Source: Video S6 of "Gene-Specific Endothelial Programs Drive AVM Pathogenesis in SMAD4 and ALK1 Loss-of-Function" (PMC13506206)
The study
The authors deplete SMAD4 or ALK1, two BMP-pathway genes mutated in hereditary hemorrhagic telangiectasia, in human umbilical vein endothelial cells (HUVECs) using siRNA, and study how the cells behave under laminar flow.

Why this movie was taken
Patients' vessels contain mutant and normal cells together, so two HUVEC populations were mixed 1:1 in one monolayer. Green (CellTracker Green) marks control-siRNA cells; CellTracker Red, shown here as magenta, marks the partner population: most likely ALK1 siRNA, otherwise control or SMAD4 siRNA. Colour is a whole-cell dye label, not a reporter of activity. Single merged panel, 3×3 stitched tiles, 20 h and longer under low shear stress (0.6 Pa). One frame every 7.5 min, 500 frames, about 2.5 days. Clock in hours at top right of the first frame. No scale bar; flow direction not marked in the frames seen.

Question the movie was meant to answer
How do the two populations move relative to the flow over time, and does the partner population affect how control cells move?

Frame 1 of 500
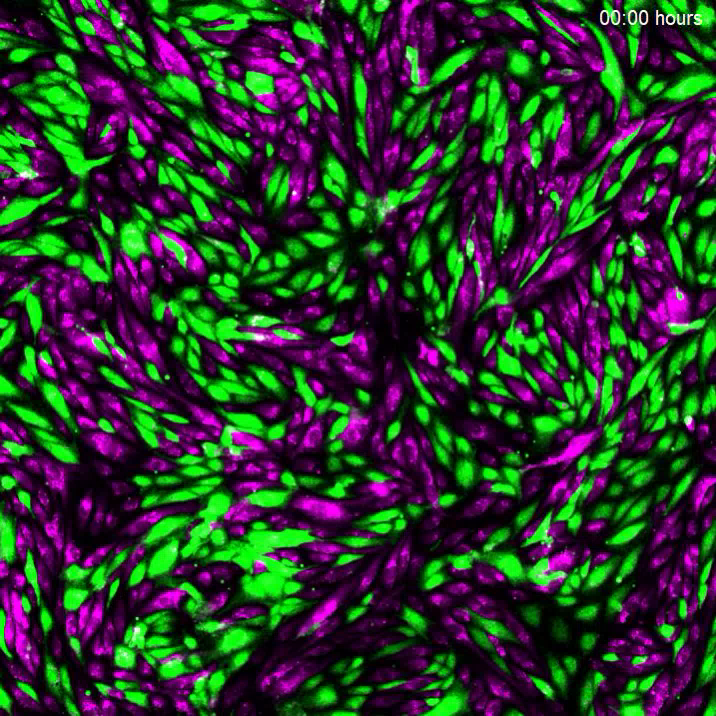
This is a confluent monolayer of human umbilical vein endothelial cells: two populations that share one sheet, are coupled by cell-cell junctions and sit under the same shear. Control-siRNA cells carry one dye and the partner cells, most likely ALK1-depleted, carry the other, so the label reports identity rather than signalling. In other work, endothelial cells sense shear through junctional complexes containing PECAM-1, VE-cadherin and VEGF receptors, then polarise and often migrate against the flow. BMP9/10 signalling through ALK1 and SMAD4 tunes these responses, and its loss in hereditary hemorrhagic telangiectasia is thought to contribute to malformed arteriovenous connections. The experiment asks whether each population reads flow for itself or is steered by its neighbours.

At 0 h the populations are intermingled, as single cells and small like-labelled clusters, with no large-scale sorting. Most cells are already spindle-shaped and lie parallel to their neighbours across the dye boundary, but these aligned patches turn and swirl into one another, with no axis shared by the whole sheet. That suggests local crowding and contact set orientation so far, rather than flow. The few dark patches contain faint cells, so they are probably poorly labelled areas rather than true gaps. A single frame cannot show migration direction.

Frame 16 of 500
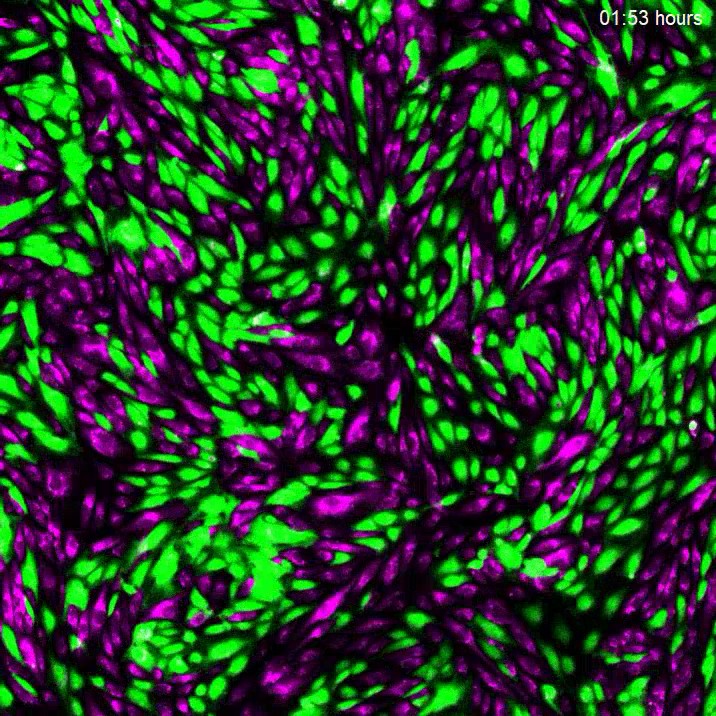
The monolayer is rearranging locally, and so far without a collective response to flow. Over nearly two hours the cells shift by about a cell length or less, in differing directions, and both populations stay intermingled with no net drift. The swirling aligned patches seen at 0 h persist.

Individual cells also change shape. Some, most obviously controls, become shorter and plumper; several with long tails, including one bright partner cell and a branched control cell, pull these in and become compact. Across the sheet the loss is slight: median length-to-width ratio falls from about 2.3 to 2.2 in controls and from 2.2 to 2.0 in partners. Little changes in the first 40 minutes; most of the remodelling follows. Retraction in both populations suggests a shared stimulus, probably actomyosin contraction and adhesion turnover as cells adjust to new shear. Recovery from handling or a medium change could do the same, and saturated dye display may exaggerate the plumpness of control cells. No difference in migration between the populations is visible yet.

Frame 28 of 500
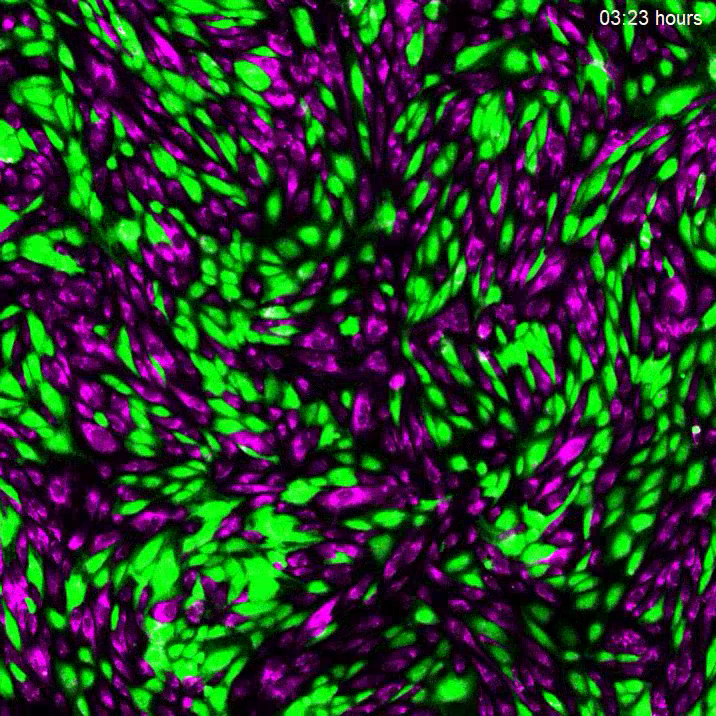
The monolayer is still exchanging neighbours locally, with no collective response to flow. Over these 90 minutes most cells of both populations creep a fraction of a cell length in differing directions, and many clusters, such as the large control patches, stay almost in place. Junctional coupling and crowding probably limit movement to what neighbours allow. The swirling aligned domains persist, so shear has not yet imposed a shared axis.

Shape change is now patchy rather than sheet-wide. Near the centre, one elongated control cell draws into a compact, angular form, and a spindle-shaped partner cell becomes a small, bright, rounded body late in the interval. Rounding before division could explain the latter, but so could retraction or detachment; no daughters are visible. Many cells of both populations remain spindle-shaped, so the earlier shortening has not become a general loss of elongation. The populations remain intermingled, with no clear difference in migration, so any influence of partners on controls cannot yet be judged.

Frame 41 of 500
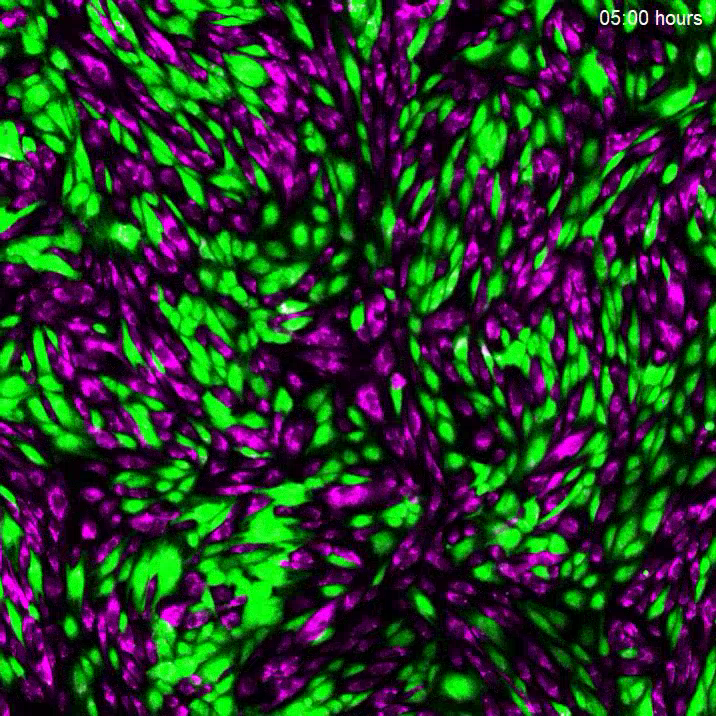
The sheet is still rearranging locally, but the first trace of a shared axis is appearing. Cells slip past or wedge between neighbours, moving less than a cell length over about 95 minutes, and neither population shows a coherent drift. Yet more cells of both populations now point the same way: on a scale from 0 (random) to 1 (parallel), alignment has risen from nearly 0 at the start to about 0.3, and to about 0.5 for controls in the right half. The domains still curve into one another, so this is a bias rather than a uniform order.

In the large control-rich patch at lower left, control cells change outline while a slender partner cell comes to lie within a fan-shaped control group. This suggests that contacts between unlike cells are remodelled without breaking up the monolayer, probably through junction turnover and protrusion.

Shape changes go both ways. The compact, angular control cell near the centre appears elongated again, while some controls in a fan-shaped group right of centre become more compact. The rounded partner cell nearby stays small and bright, with no visible daughters, which makes mitotic rounding less likely than retraction or partial detachment. No partner effect on control migration is clear.

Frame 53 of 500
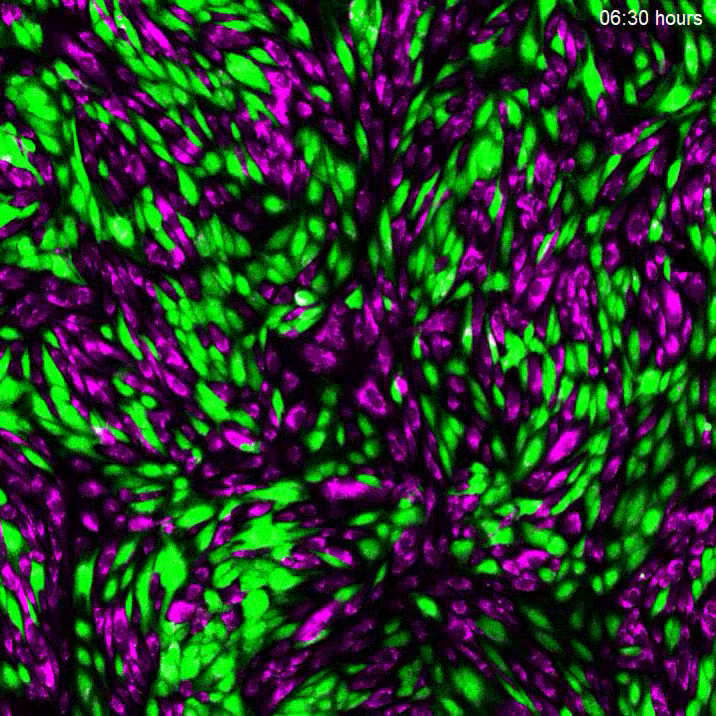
Six and a half hours in, the cells are turning onto a common axis while still not travelling together. Alignment has risen to about 0.45 in controls and 0.4 in partners (0 is random, 1 parallel), strongest in the right half, so both populations appear to share an orienting cue. Flow is the obvious candidate, but with its direction unmarked the axis could lie along or across it. In other work, HUVECs align with flow between about 10 and 20 dyn/cm² and lie misaligned or across it outside that range [PMC4337723]; this experiment, at 6 dyn/cm², is below it. Packing could also spread one axis.

Within that trend cells still behave individually. In the left-hand domain, a wedge-shaped control cell draws out over about an hour into a long, thin spindle, while nearby controls with pointed ends become blunter, which suggests that neighbour contacts and tension, probably through actomyosin and junction turnover, still set each cell's shape.

In the lower-left control patch, some broad, jagged cells become compact and easier to tell apart. The rounded partner cell near the centre remains, small and bright, with a control cell pressed against it and partly overlapping it. Both populations remain intermingled, so a partner effect on control migration cannot yet be judged.

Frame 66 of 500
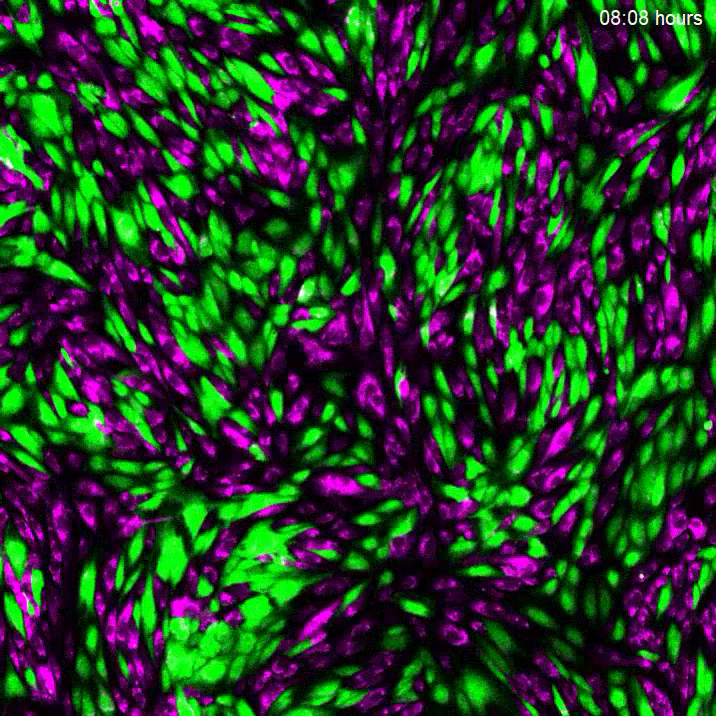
Eight hours in, the sheet keeps the shared axis it gained earlier, still without net drift, and cells probe and retract locally where differently oriented domains meet at lower left. There, a partner cell extends a thin process toward a neighbouring control cell within about 15 minutes and keeps it for more than an hour, while that control cell changes from an elongated body to a wedge pointing across its former axis. Just below, a large control cell loses its hooked tail and becomes compact. Such seams probably expose cells to conflicting pulls from their neighbours, so actin-driven protrusion and actomyosin retraction can reset polarity there.

The long control spindle noted earlier in the left-hand domain is no longer distinct, and shorter cells occupy its place, so one cell's elongation is transient even though the orientation of the sheet as a whole holds (alignment about 0.4 in both populations). Partner cells also become visible within the large control patch, by insertion or overlap. Mixing continues, and neither population shows directed migration yet.

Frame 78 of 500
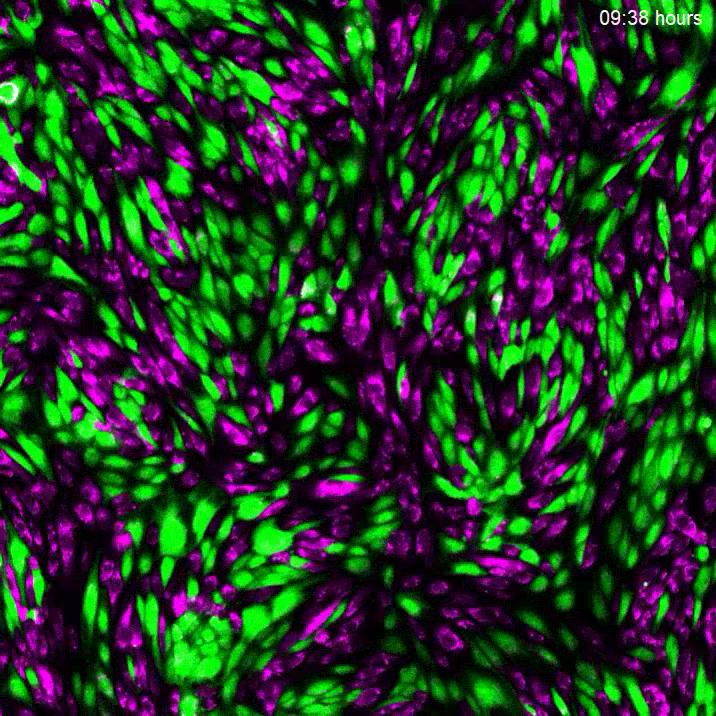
The sheet holds its shared axis while cells along the lower-left seam between domains pull in. The partner cell there keeps its thin process for about half an hour, then shortens it from roughly 08:50 and ends as a compact body. The contact was therefore transient probing, not the start of directed migration. Nearby, a broad control cell with jagged edges loses its points and rounds up, and the long control cell above it shortens to a plump form. Both populations thus retract within the same hour, probably by actomyosin contraction as adhesions and junctions release, without visible gaps opening.

Control cells in the large cluster below now form a tighter, rounder island with distinct outlines. Local packing could explain this; one island is not evidence of sorting by genotype. Elsewhere the domains curve into one another but mostly lie near the common axis (alignment about 0.4 in both populations). Nearly ten hours in, cells are oriented together but do not travel together, so neither flow-directed migration nor a partner effect on controls is evident.

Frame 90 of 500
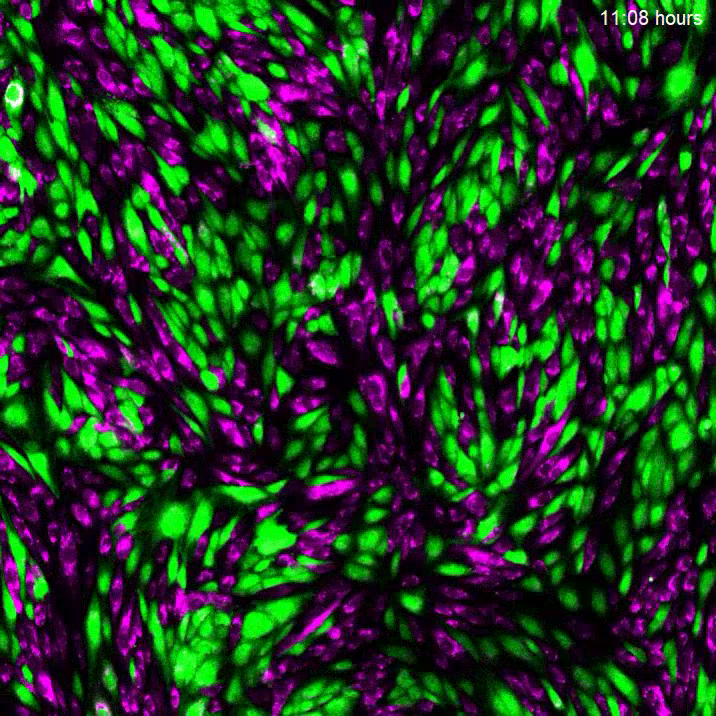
The sheet is still remodelling cell by cell within its shared axis, but around the lower-left seam several control cells now lengthen again after the last interval's retraction. A plump control cell on the seam flattens, mostly after about 10:30, into a long lens parallel to the partner cells beside it. To its upper right, a cluster of blunt control cells draws out along a shared diagonal. Between them, a small control cell swings from lying along the seam to standing across it within about 45 minutes, then holds that orientation. These neighbours take up different axes although most of the sheet shares one, so at this seam local contacts and tension probably outweigh whatever orients the rest.

The large control cell below the seam rounds its body while keeping a thin, spread margin, which suggests contraction without detachment. The tight control island below loosens and lengthens, so its compaction was transient packing rather than sorting. After eleven hours, neither population shows net drift, and a partner effect on control migration remains unresolved.

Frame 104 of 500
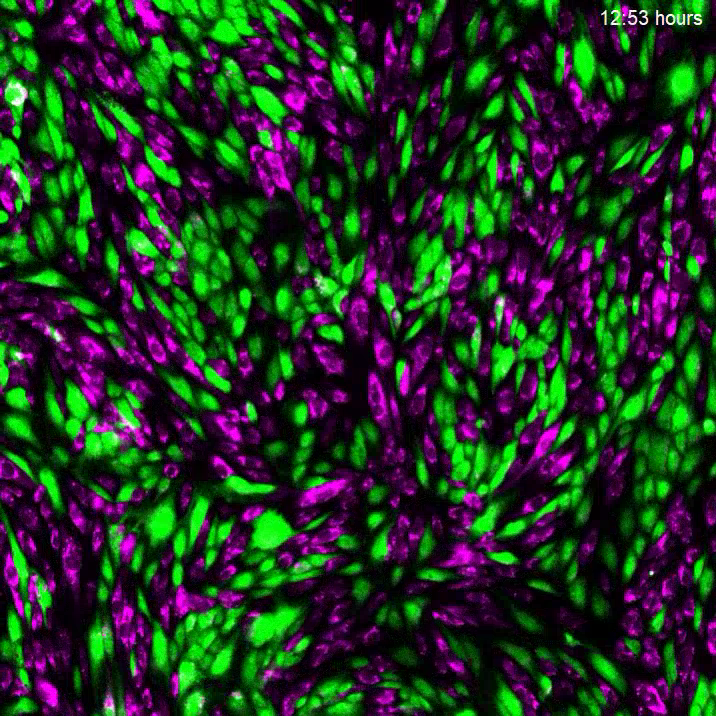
The sheet is still remodelling locally, now most clearly in the upper-left domain, where a partner cell polarises beside a control patch. From a ragged outline it becomes a tapered body and, by about 11:45, trails a thin process along the local diagonal, which it keeps for over an hour. This could be a leading protrusion or a stretched tail, since the body hardly moves. Just before, a narrow control cell near the process tip turns bright and beaded at 11:23 and is gone by 11:45. That fits blebbing and detachment, perhaps death, though passing debris is possible.

A dark area then widens there around a single control cell, while the adjoining controls pack into shorter, cobblestone-like shapes. Local retraction or cell loss could open it, but weakly labelled cells may fill it. Some controls above slide along the diagonal, whereas large controls elsewhere barely move. Nearly 13 hours in, the common axis has strengthened further (control alignment about 0.5), yet neither population shows net drift. Orientation and directed travel are therefore separate responses so far, and one polarised partner cell cannot establish a genotype effect.

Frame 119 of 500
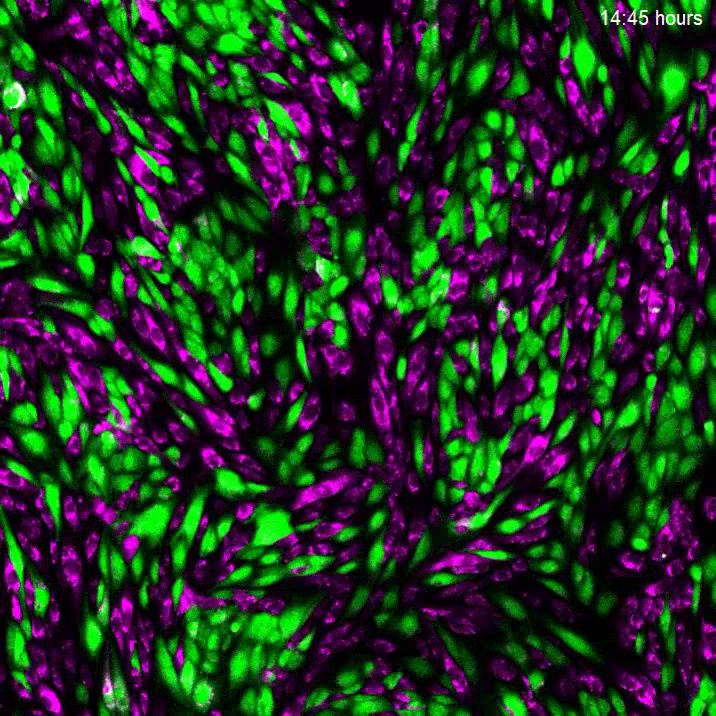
The monolayer is still remodelling cell by cell, and cells change shape much more than they make net progress. In the left-centre domain, a blocky control cell narrows over about an hour into a long, thin spindle. Another control cell, on the lower-left seam, changes from a long lens to a wedge with one pointed tail, while its large control neighbour barely moves. In the lower centre, control and partner cells draw out along the same diagonal, as expected if local packing and junctional tension orient both genotypes.

Right of the upper centre, by contrast, several tapered control cells give way to a cluster of rounder ones. At the dark area, controls along the upper-left margin elongate toward it, perhaps spreading into freed space, but it has not closed. The partner cell's thin process there is no longer distinct, which weakens the idea that it was leading directed migration. Nearly 15 hours in, most of the sheet keeps its shared axis, most strongly in the right half, but has no net drift, and any partner effect on controls remains unresolved.

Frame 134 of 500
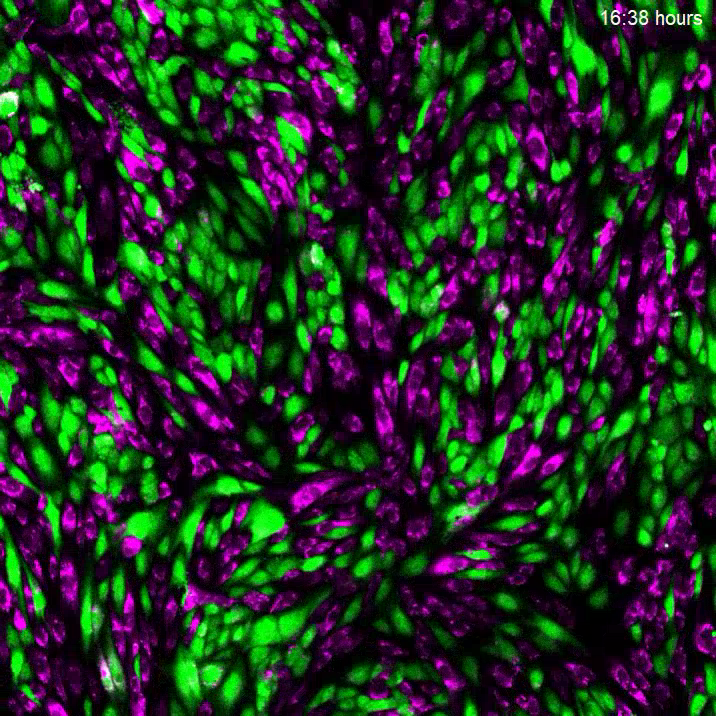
The sheet is still remodelling locally, but it now also appears to lose cells one at a time, without breaking up. Just above the lower-left seam, a small control cell rounds up, becomes shrunken and irregular by 15:45, and leaves only specks by 16:00. That sequence fits apoptosis or extrusion better than migration, though the dye cannot show which. The partner cell beside it starts compact and by 16:38 is angular, with one corner toward the vacated space. It probably respreads as that contact is lost, so neighbours of either genotype may help to keep the monolayer sealed. Control-dye specks also appear in the upper-left domain, perhaps from other dying cells.

At the earlier dark area, dim controls form a fan of long bodies along its margin, which supports stretching into freed space, although it is not fully covered. The large seam control cell stays put. Nearly 17 hours in, neither population drifts, and a few losses cannot establish a genotype effect.

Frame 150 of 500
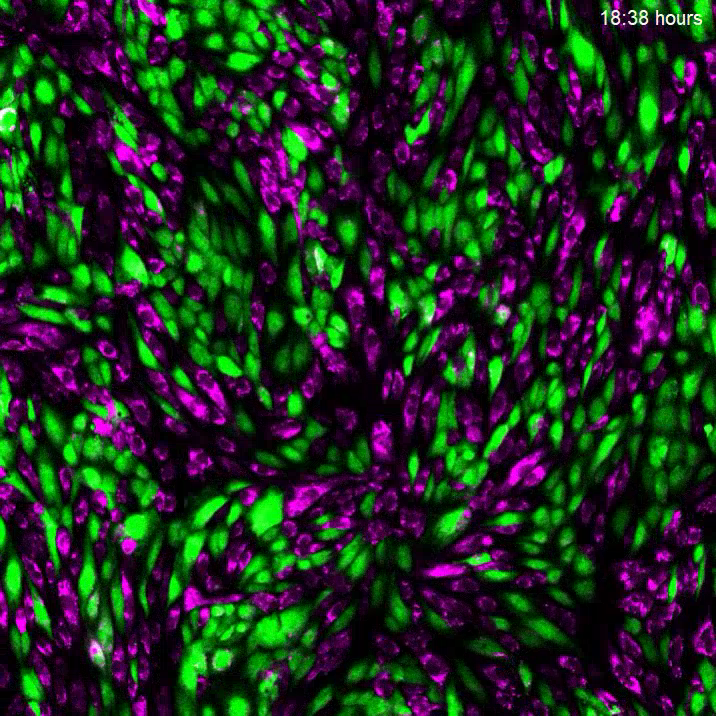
The sheet is at its most aligned so far, with controls at about 0.6 (0 is random, 1 parallel), and within that order it covers one sparse site while another opens. In the upper-left domain, the fan of dim controls broadens and occupies much of the earlier dark area, which supports spreading into freed space. Near the centre, a dark patch widens between partner cells, mostly after about 17:38, while a neighbouring partner cell becomes short and bright. Elongated cells radiate around a point just below it. In other aligned cell layers such convergence sites concentrate stress, so tension may be pulling cells apart here, although poorly labelled cells could still cover the patch.

At the lower-left seam, a long control cell draws in its tail above the large control cell and slides round its flank, becoming shorter and steeper. The partner cell beside the earlier loss keeps its wedge shape along the seam, consistent with stable respreading. Controls below pack into small, round forms again.

Nearly 19 hours in, neither population drifts collectively, and a partner effect on control migration remains unresolved.

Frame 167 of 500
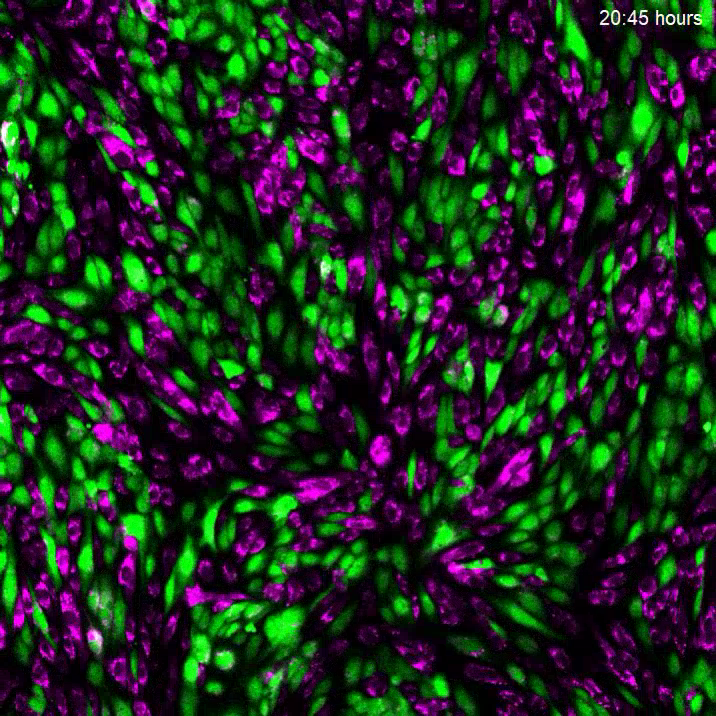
The sheet is still remodelling locally, and it partly refills the sparse site near the centre. Partner and control cells now occupy more of its margins, leaving a smaller dark area, so the opening was not a lasting tear. Spreading or sliding from the edges probably covers it, although the tension suggested earlier remains untested. The bright partner cell just below becomes oval, with no visible daughters.

Left of this convergence site, a broad control cell shifts and then, mostly after 20:00, shrinks to a smaller, irregular body. A neighbouring control bends into a crescent, and partner cells become distinct between them. Exchange of position, or exposure of cells that had been overlapped, could explain this. Farther left, a ragged partner cell draws into a bright, compact body by about 19:45 and stays that way, as expected for contraction or partial detachment.

After nearly 21 hours, the shared axis holds (control alignment about 0.5) with local breaks such as the convergence site, but there is still no clear collective drift, so a partner effect on control migration remains unresolved.

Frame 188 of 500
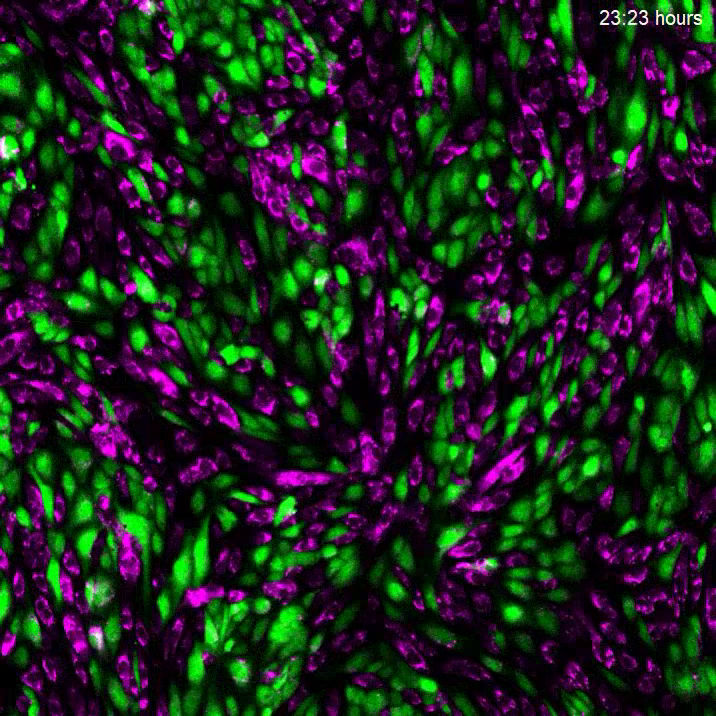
Several compact partner cells spread out again, so their earlier contraction was reversible. The bright, compact partner cell in the left-hand domain becomes ragged and flattened, mostly after 22:00, and the oval one near the centre turns irregular and tapered with no visible daughters, which argues against mitotic rounding. On the lower-left seam, another rounded partner cell lengthens into a ragged band along the flank of a bright control. Renewed protrusion and adhesion probably drive this, although dying cells could also look ragged.

Controls remodel as well: the crescent-shaped cell straightens into a shorter wedge, and an angular control at left centre becomes part of an arched row around a partner cell. Control-dye specks appear near the left edge at 21:15, perhaps from a dying cell.

A dark area widens beside the respreading left-hand partner, so local coverage still fluctuates, unless dim cells lie there. After more than 23 hours, the shared axis persists with converging domains as local exceptions, drift is still not clear, and a few respreading partners do not establish a genotype effect.

